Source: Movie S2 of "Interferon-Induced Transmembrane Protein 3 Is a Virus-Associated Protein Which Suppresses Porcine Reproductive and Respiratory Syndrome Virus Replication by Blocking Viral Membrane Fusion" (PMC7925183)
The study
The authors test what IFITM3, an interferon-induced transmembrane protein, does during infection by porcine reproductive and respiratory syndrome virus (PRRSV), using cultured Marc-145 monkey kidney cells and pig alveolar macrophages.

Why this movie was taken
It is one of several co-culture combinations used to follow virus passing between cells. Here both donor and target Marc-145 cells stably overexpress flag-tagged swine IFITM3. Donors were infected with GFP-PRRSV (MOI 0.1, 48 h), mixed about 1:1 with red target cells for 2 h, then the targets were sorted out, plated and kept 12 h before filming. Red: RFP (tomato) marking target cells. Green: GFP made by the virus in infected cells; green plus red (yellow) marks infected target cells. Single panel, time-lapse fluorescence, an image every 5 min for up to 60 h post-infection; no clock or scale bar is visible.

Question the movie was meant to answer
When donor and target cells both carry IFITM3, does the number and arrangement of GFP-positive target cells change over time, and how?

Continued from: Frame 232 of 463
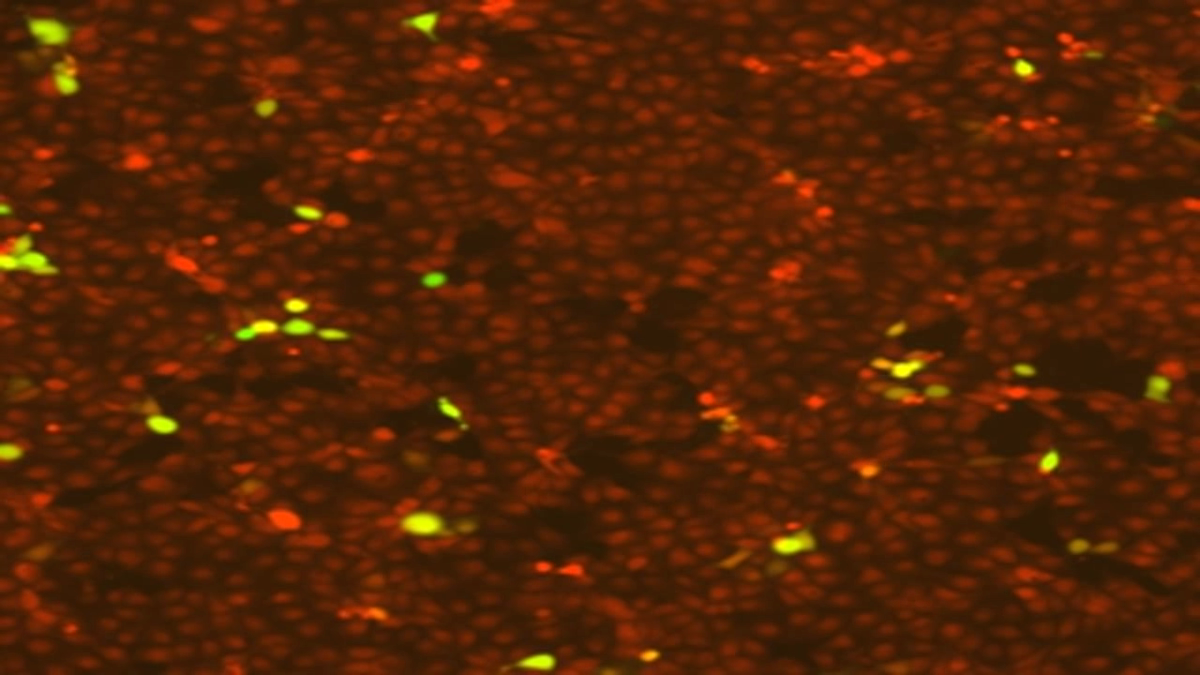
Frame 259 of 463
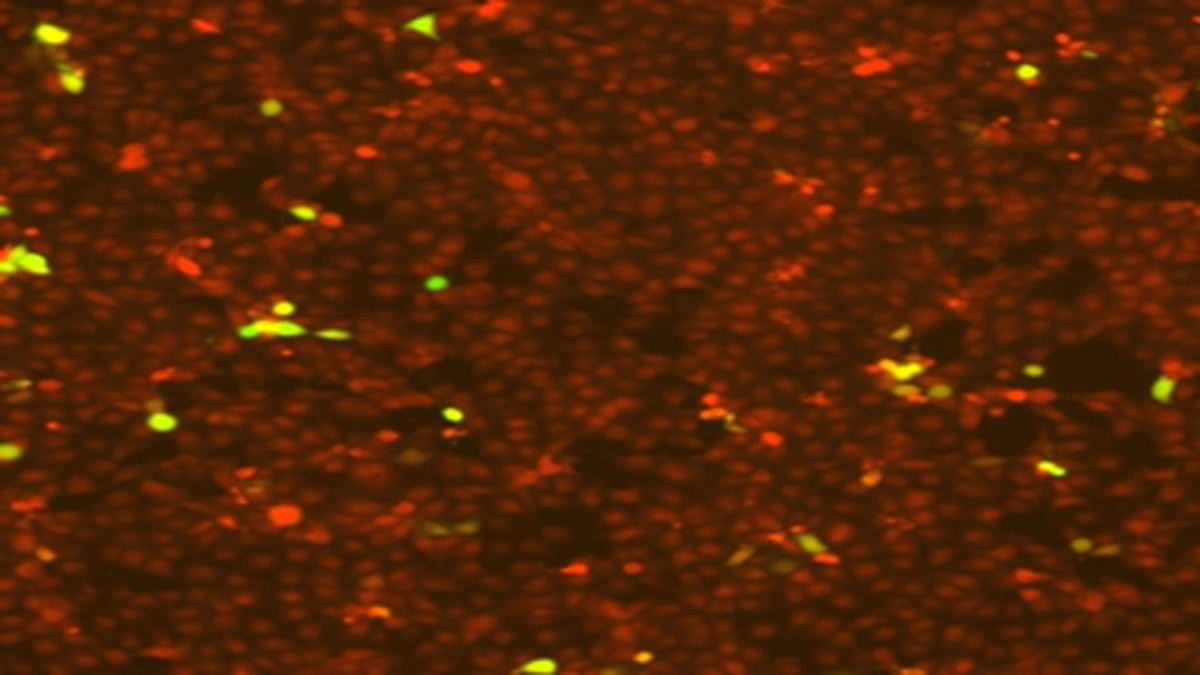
Two long-rounded infected cells now lose their contents, so death under shared IFITM3 removes productive hosts faster than visible new infections replace them. The low founder drops from bright to faint within about 25 minutes, leaving its neighbour positive. The large target low in the left half stays bright for about 100 minutes, then loses GFP and tomato together within about 25, down to a dim remnant beside its faint neighbour. Nearby infected cells keep their GFP, so dimmer illumination is not the cause; membrane failure and leakage is likeliest, with detachment possible. Both had been compact for at least seven hours, making rounding an early stage of a slow death.

Another positive target, beside a gap in the left half, withdraws its long process and condenses. The left founder draws tightly against the adjacent pair, but fusion is not resolved.

No clear new positives surround the two dying cells. Any virus they released could still be silent in neighbours, and only about four and a half hours have passed since the last weak newcomers turned on, so this lull cannot yet be credited to IFITM3.

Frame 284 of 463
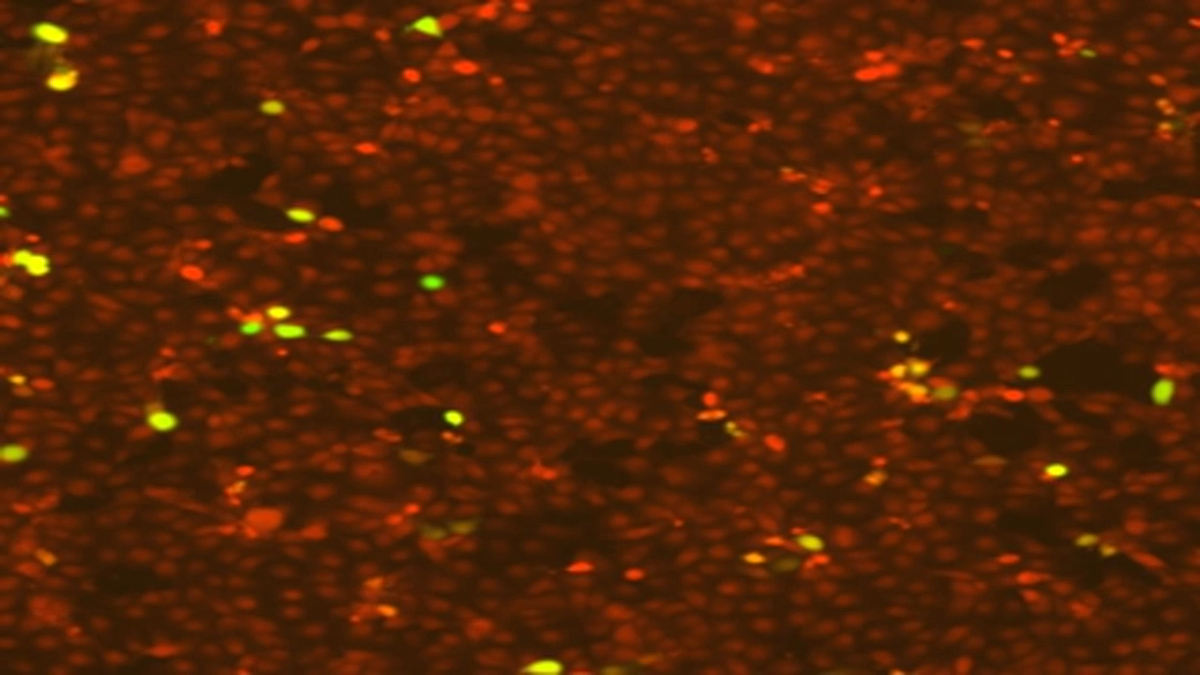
Death now reaches the clusters that local passage built, while no clear new host turns on, so infected cells under shared IFITM3 are being lost without visible replacement. The right-half founder's bright, irregular mass loses its centre, and most of its GFP, between two consecutive frames, leaving weaker positive lobes and tomato-rich bodies. So sudden a loss points to rupture of its membrane. The upper-right founder, which rounded long before, goes from bright to nothing within about 10 minutes, and its tomato goes with the GFP.

The left founder also appears to die: the GFP bridge it formed with the adjacent pair fades over about half an hour, leaving tomato-rich fragments where it lay and four separate compact positives, its former neighbours, around them. That argues against lasting fusion and fits contraction followed by leakage from one member.

Elsewhere, two weak, elongated targets, one beside the low founder's surviving neighbour and one low in the right half, shrink into small, brighter bodies, probably as adhesion fails. The intervening sheet stays largely intact and GFP-negative. About six and a half hours without a clear newcomer is still short enough for delayed expression to contribute, and restriction by IFITM3 needs a control.

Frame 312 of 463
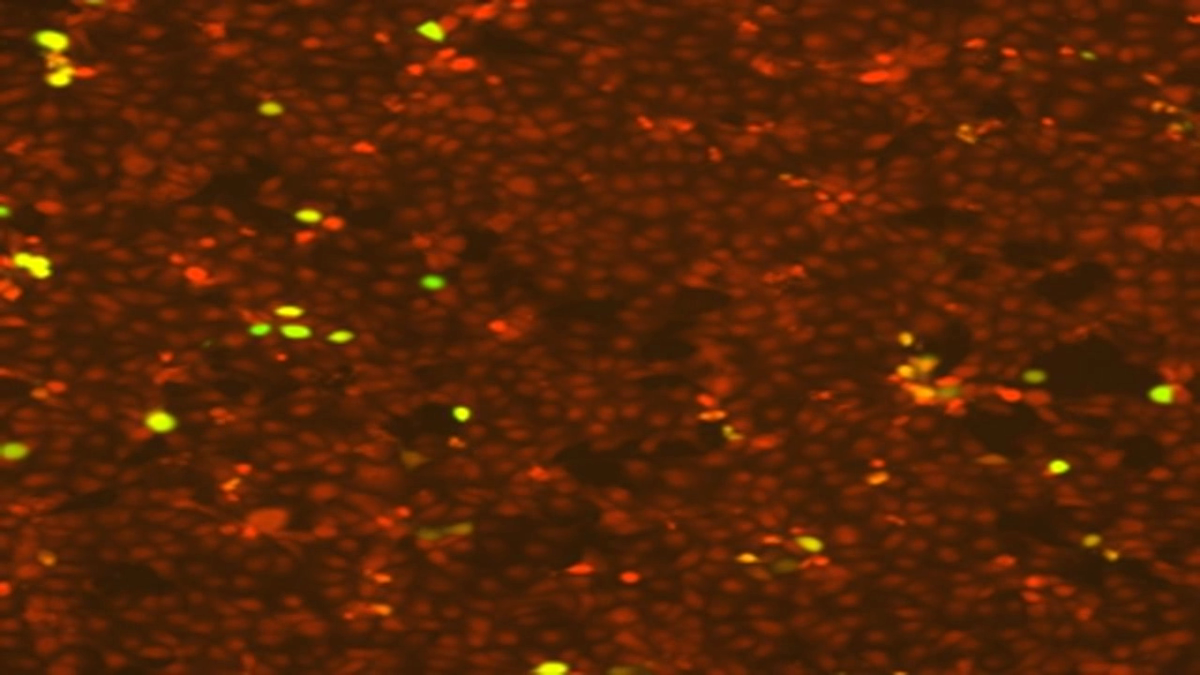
Infection now holds nearly steady: over these 2 h 20 min no clear new target turns on inside the field, and most compact GFP-positive cells keep their signal. Membranes of these rounded cells probably remain intact, since they still retain cytosolic GFP, so the burst of losses has eased.

Slower damage continues. The infected cell at the right border and the angular one near the top draw into rounder bodies, continuing the loss of adhesion. In the left founder's cluster, the tomato-rich remnant of the founder fades within about 25 minutes while the four GFP-positive survivors persist, so it probably leaked or dispersed. The faded upper-right cell gives way to small tomato-rich pieces, which supports fragmentation. By contrast, two weak positives low in the left half remain elongated and come to lie end to end, apparently still attached.

With uninfected targets still abundant beside them, about nine hours without a clear newcomer is not explained by a lack of nearby cells. That is longer than the first wave took to appear after filming began, so delayed expression alone becomes a weaker explanation. Restriction by IFITM3, low virus output or poor susceptibility all remain possible.

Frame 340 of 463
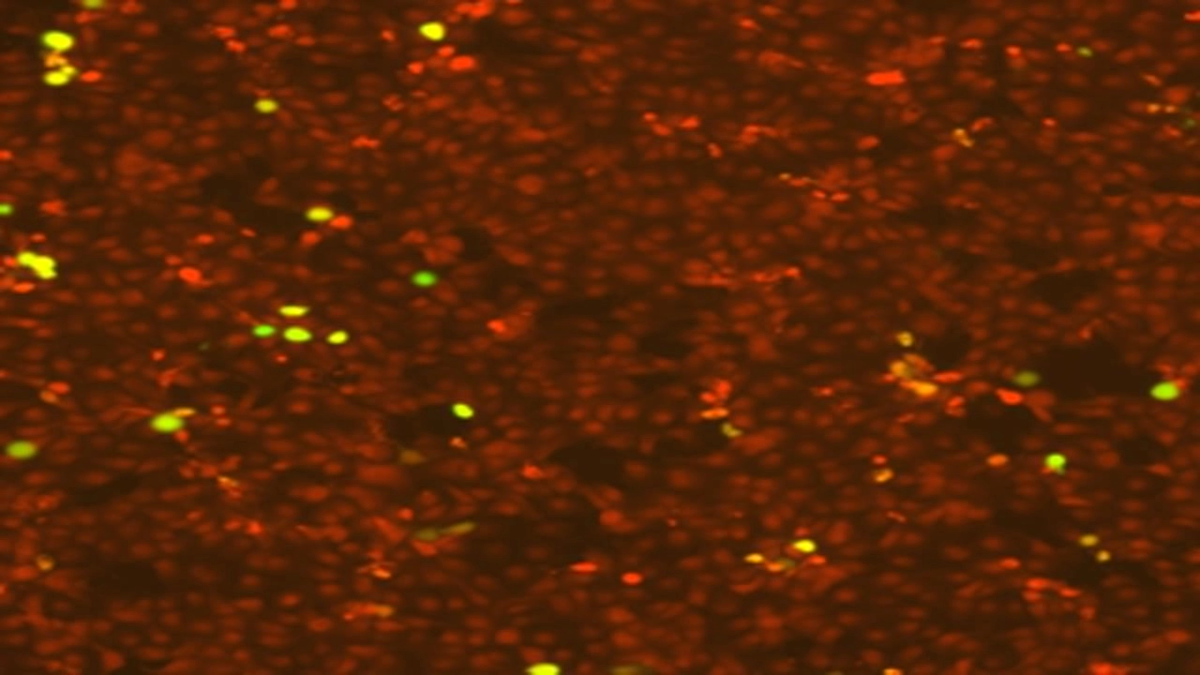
Infection still gains no clear new host inside the field, now about eleven hours after the last weak newcomers, while cell damage continues slowly. The four survivors of the left founder's cluster keep their places and GFP, so their membranes are probably still sealed.

Death also reaches cells with no visible infection. A large, spread, tomato-bright target low in the left half, GFP-negative throughout, loses its signal within about 25 minutes, leaving only small pieces. Lysis or detachment is likeliest. Virus without detectable GFP is possible, but so is unrelated death in a crowded, ageing sheet, so not every loss is evidence of PRRSV killing.

Below the left founder's cluster, a big rounded infected cell shows a tomato-rich, GFP-positive piece at its edge, which then stretches into a short tail. A weakly positive neighbour had touched that cell for many hours and is no longer seen on its own, so the piece is probably that neighbour, contracted and shifted, and I would not count it as transmission. The right-half cluster loses more of its weak GFP, and a faint positive nearby becomes compact, continuing the retraction seen before.

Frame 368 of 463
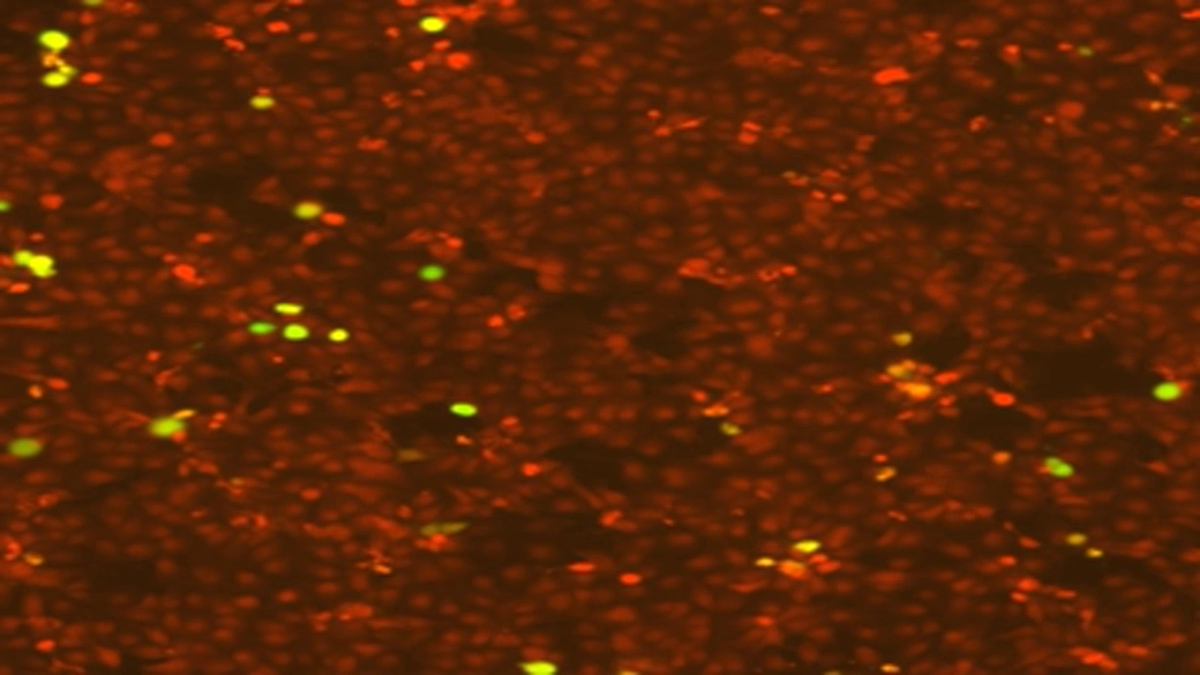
Infected cells go on failing slowly without being replaced: no clear new target turns on in the field, about thirteen and a half hours after the last weak newcomers. The weak positive at the edge of the large right-hand gap weakens slowly for nearly two hours, then loses its remaining GFP within about 10 minutes. Nearby positives keep theirs, so membrane leakage or detachment is likelier than dimmer illumination.

Just below it, a compact, bright infected cell becomes two-lobed and less intense within about 45 minutes and stays so, yet its total GFP hardly changes, so it spreads its contents rather than losing them. Blebbing or loosening of a dying cell is my guess; division is possible, but the second lobe is not a new host, because it emerges from a cell already full of GFP. In the small cluster low in the right half, a faint GFP-positive member gives way to tomato-rich bodies, probably contracted neighbours or fragments.

The four survivors of the left founder's cluster remain bright and separate, showing that rounded cells can retain their contents for many hours. Abundant GFP-negative targets persist around all of them, but this alone cannot identify IFITM3 as the barrier.

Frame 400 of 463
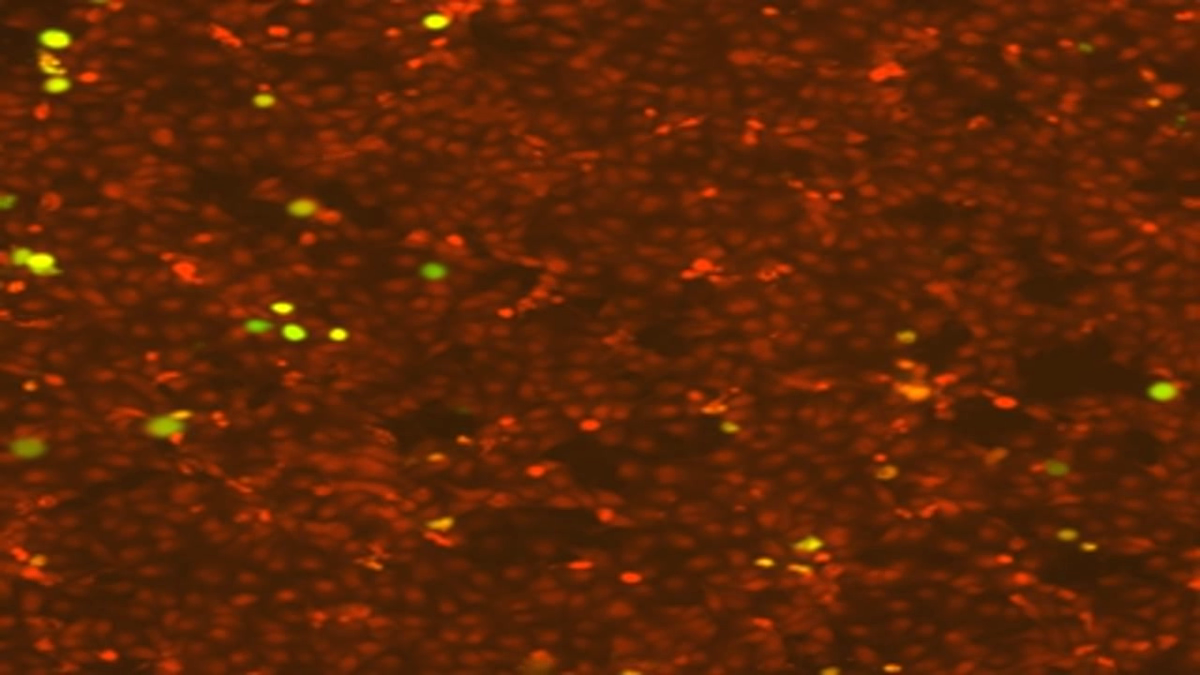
Another burst of infected-cell death takes hold late in these 2 h 40 min, with no clear new host in the field, about sixteen hours after the last weak newcomers. The compact target beside the gap in the left half, which condensed many hours ago, stays bright for nearly two hours, then loses GFP and tomato together within about 25 minutes. The bright cell at the lower border fades to a dim tomato-rich remnant, and the two-lobed cell on the right also loses most of its GFP, which favours blebbing in a dying cell over division. Other positives keep their signal, so membrane leakage is likeliest.

Two rounded infected cells near the left border, including the big one below the left founder's cluster, grow broader and paler, one by over a third in area, while their total GFP hardly changes. They are not yet leaking; swelling before rupture is likely, although lifting out of focus would look similar.

The weak elongated pair low in the left half contracts into a small, brighter body; the faint positive above it does the same within about an hour, continuing the loss of adhesion. A GFP-negative target right of the left founder's cluster breaks into a beaded chain, probably apoptotic fragmentation, but nothing ties it to virus.

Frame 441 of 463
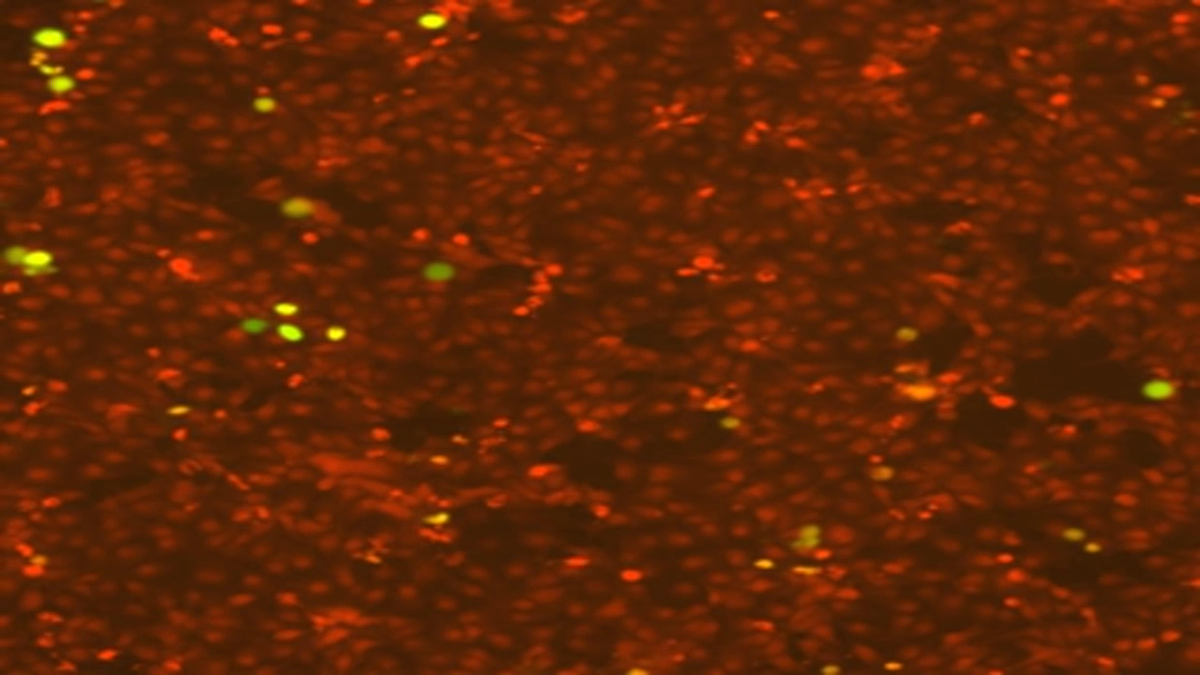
Infected-cell death continues over these 3 h 25 min without visible replacement, about nineteen and a half hours after the last weak newcomers under shared IFITM3. The big rounded cell below the left founder's cluster, already broadened, keeps its total GFP for nearly two hours, then loses it within about 30 minutes, most likely by membrane failure, though detachment is possible. The small tomato- and GFP-positive piece against it keeps its signal, so it has its own sealed membrane, as either a separate cell or a fragment. The other broadened cell near the left border fades more gradually, over about 90 minutes, and the remnant of the two-lobed cell on the right disappears.

Several other rounded infected cells broaden and look paler without losing GFP overall: the greenest of the left founder's surviving neighbours, the isolated green one to its right, and one beside a gap farther up. With the same sequence just seen in the big cell, swelling is probably a step before rupture, although lifting out of focus could contribute. A member of the group low in the right half also spreads and turns irregular but keeps nearly all its GFP. The GFP-negative sheet around the dead cells remains largely intact, so any virus they released has not produced visible infection there.

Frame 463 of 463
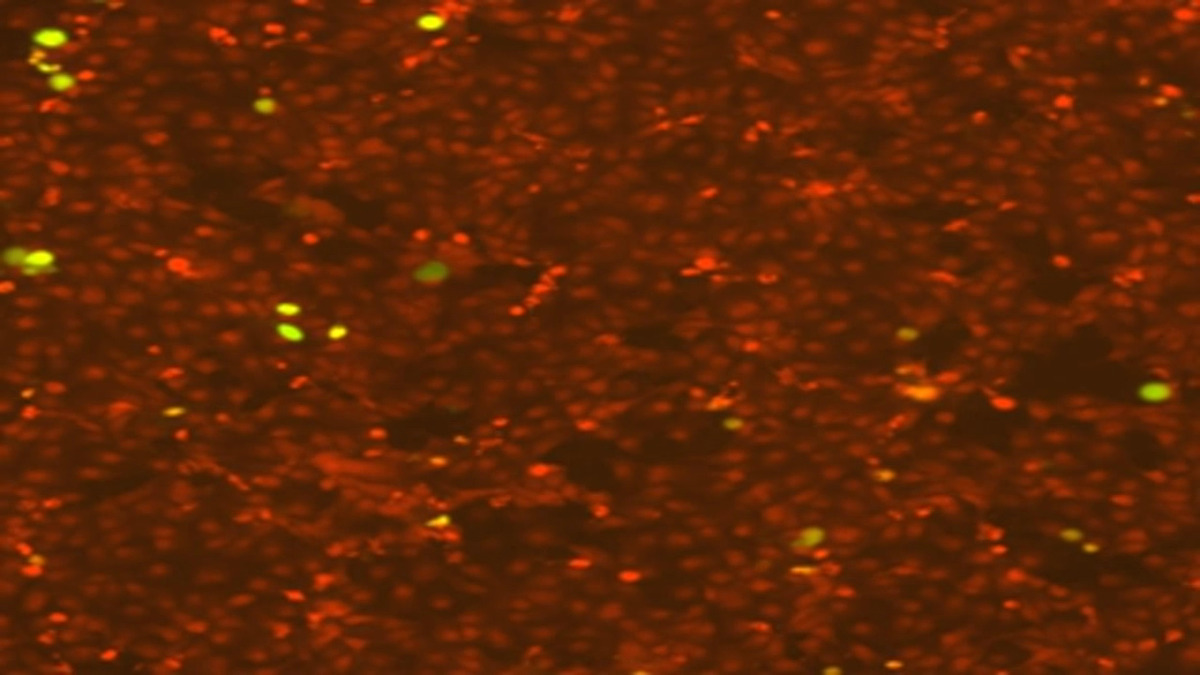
Infected cells keep dying without visible replacement through these last 110 minutes, so by the end no clear new host has turned on for about twenty-one hours. The greenest survivor of the left founder's cluster, which had been broadening while keeping its GFP, vanishes within 20 minutes while the other three stay bright. Final membrane failure or detachment is likeliest, and its scant tomato leaves open that it was a carried-over donor. Farther up, a rounded infected cell beside a gap, also broadened beforehand, fades over about an hour to a faint trace next to tomato-positive material, suggesting slower leakage. The isolated cell right of it keeps broadening with its total GFP nearly unchanged, and turns irregular only at the end. The irregular member low in the right half draws together again and is still GFP-positive.

Overall, under shared IFITM3, infection spreads in one early wave, in clusters and singly, then stalls as rounded cells swell and die among abundant GFP-negative targets. That fits restricted transmission, but showing IFITM3 is the cause needs the matching co-cultures without it.

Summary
PRRSV copies its RNA in the cytoplasm of Marc-145 cells, and viral GFP reports that expression hours after entry. Donors and targets both carry IFITM3, which in influenza blocks fusion-pore formation at the endosome (PMC3974867) and when overexpressed in Marc-145 cells lowers PRRSV replication (PMC12388377). At the start (frame 1), about five scattered cells are GFP-positive within a nearly confluent tomato-positive sheet. Their GFP rises over the first 2 h 40 min without visible spread. By 6.5 h, a cluster forms around the right-half founder. Most new infections then appear almost together, between about 7 and 10 h, and by 11 h about thirty cells are positive, some beside founders and others isolated. Local passage and free virus or delayed co-culture infections probably both contribute. Roughly ten more, mostly weak, follow up to about 17 h, and no clear ones later. Infected cells brighten, retract and round, and many stay compact for hours. From about 18 h they die: most lose GFP and tomato together within about 5–30 min, a few over 60–90 min, probably through membrane failure. Several swell first, keeping their total GFP. By 38.5 h, roughly twenty to thirty GFP-positive bodies remain, some of them fragments, with most of the surrounding sheet still GFP-negative.

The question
Yes, number and arrangement both change. GFP-positive cells rise from about five to roughly thirty (frames 1, 80 and 136) and about forty by frame 201, in small clusters and singly, then stop increasing and decline as infected cells die (frames 216–463). GFP-positive area peaks near 1.9% of the field. Clusters stay small and partly break up; they never merge into an expanding focus. Shared IFITM3 therefore does not abolish infection of new targets, but later spread is poor. In the paper's Movie S1, with vector cells as donors and targets, five founders give patches of ten or more touching cells, new positives go on appearing between frames 100 and 200, and GFP covers about 7.6% of the field at frame 201. That supports restriction by IFITM3. It is one field each, however, S1 starts with more positives per target, and no scale or clock confirms that the two were filmed alike. With IFITM3 on both sides, the movie also cannot say whether donor or target IFITM3 matters. Border crossings, fragments and possible carried-over donors make counts approximate.

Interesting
1. Infected cells round up many hours before losing GFP, and several then roughly double in area with constant total GFP before it vanishes. Early adhesion loss may precede a slow death that ends in swelling and rupture. In other work PRRSV delays apoptosis early and triggers it late in Marc-145 cells (PMC4911139), and swelling activates the membrane-rupture protein NINJ1 (PMC10657445). The sequence is clear; its cause is not, and lifting out of focus could mimic part of the swelling. Imaging a caspase reporter, a membrane-impermeant dye and cell height, with single-cell virus release assays, would test this.

2. Spread stalls after one wave despite abundant GFP-negative neighbours, even around dying cells, whereas the vector co-culture keeps gaining positives. IFITM3 could block entry into new targets or make released virions poorly infectious; secreted interferon or fewer starting infections could add to it. I am fairly sure of the stall, unsure why. Mixed co-cultures with IFITM3 on only one side, supernatant titration, JAK inhibitor and staining bystanders for viral RNA would separate these.

3. Some GFP-negative targets vanish or break into beaded fragments (frames 340 and 400). This could be bystander apoptosis, infection by virus that lost GFP, or ageing of a crowded sheet. Confidence is low. Uninfected control sheets, plus nucleocapsid and cleaved-caspase-3 staining, would distinguish them.

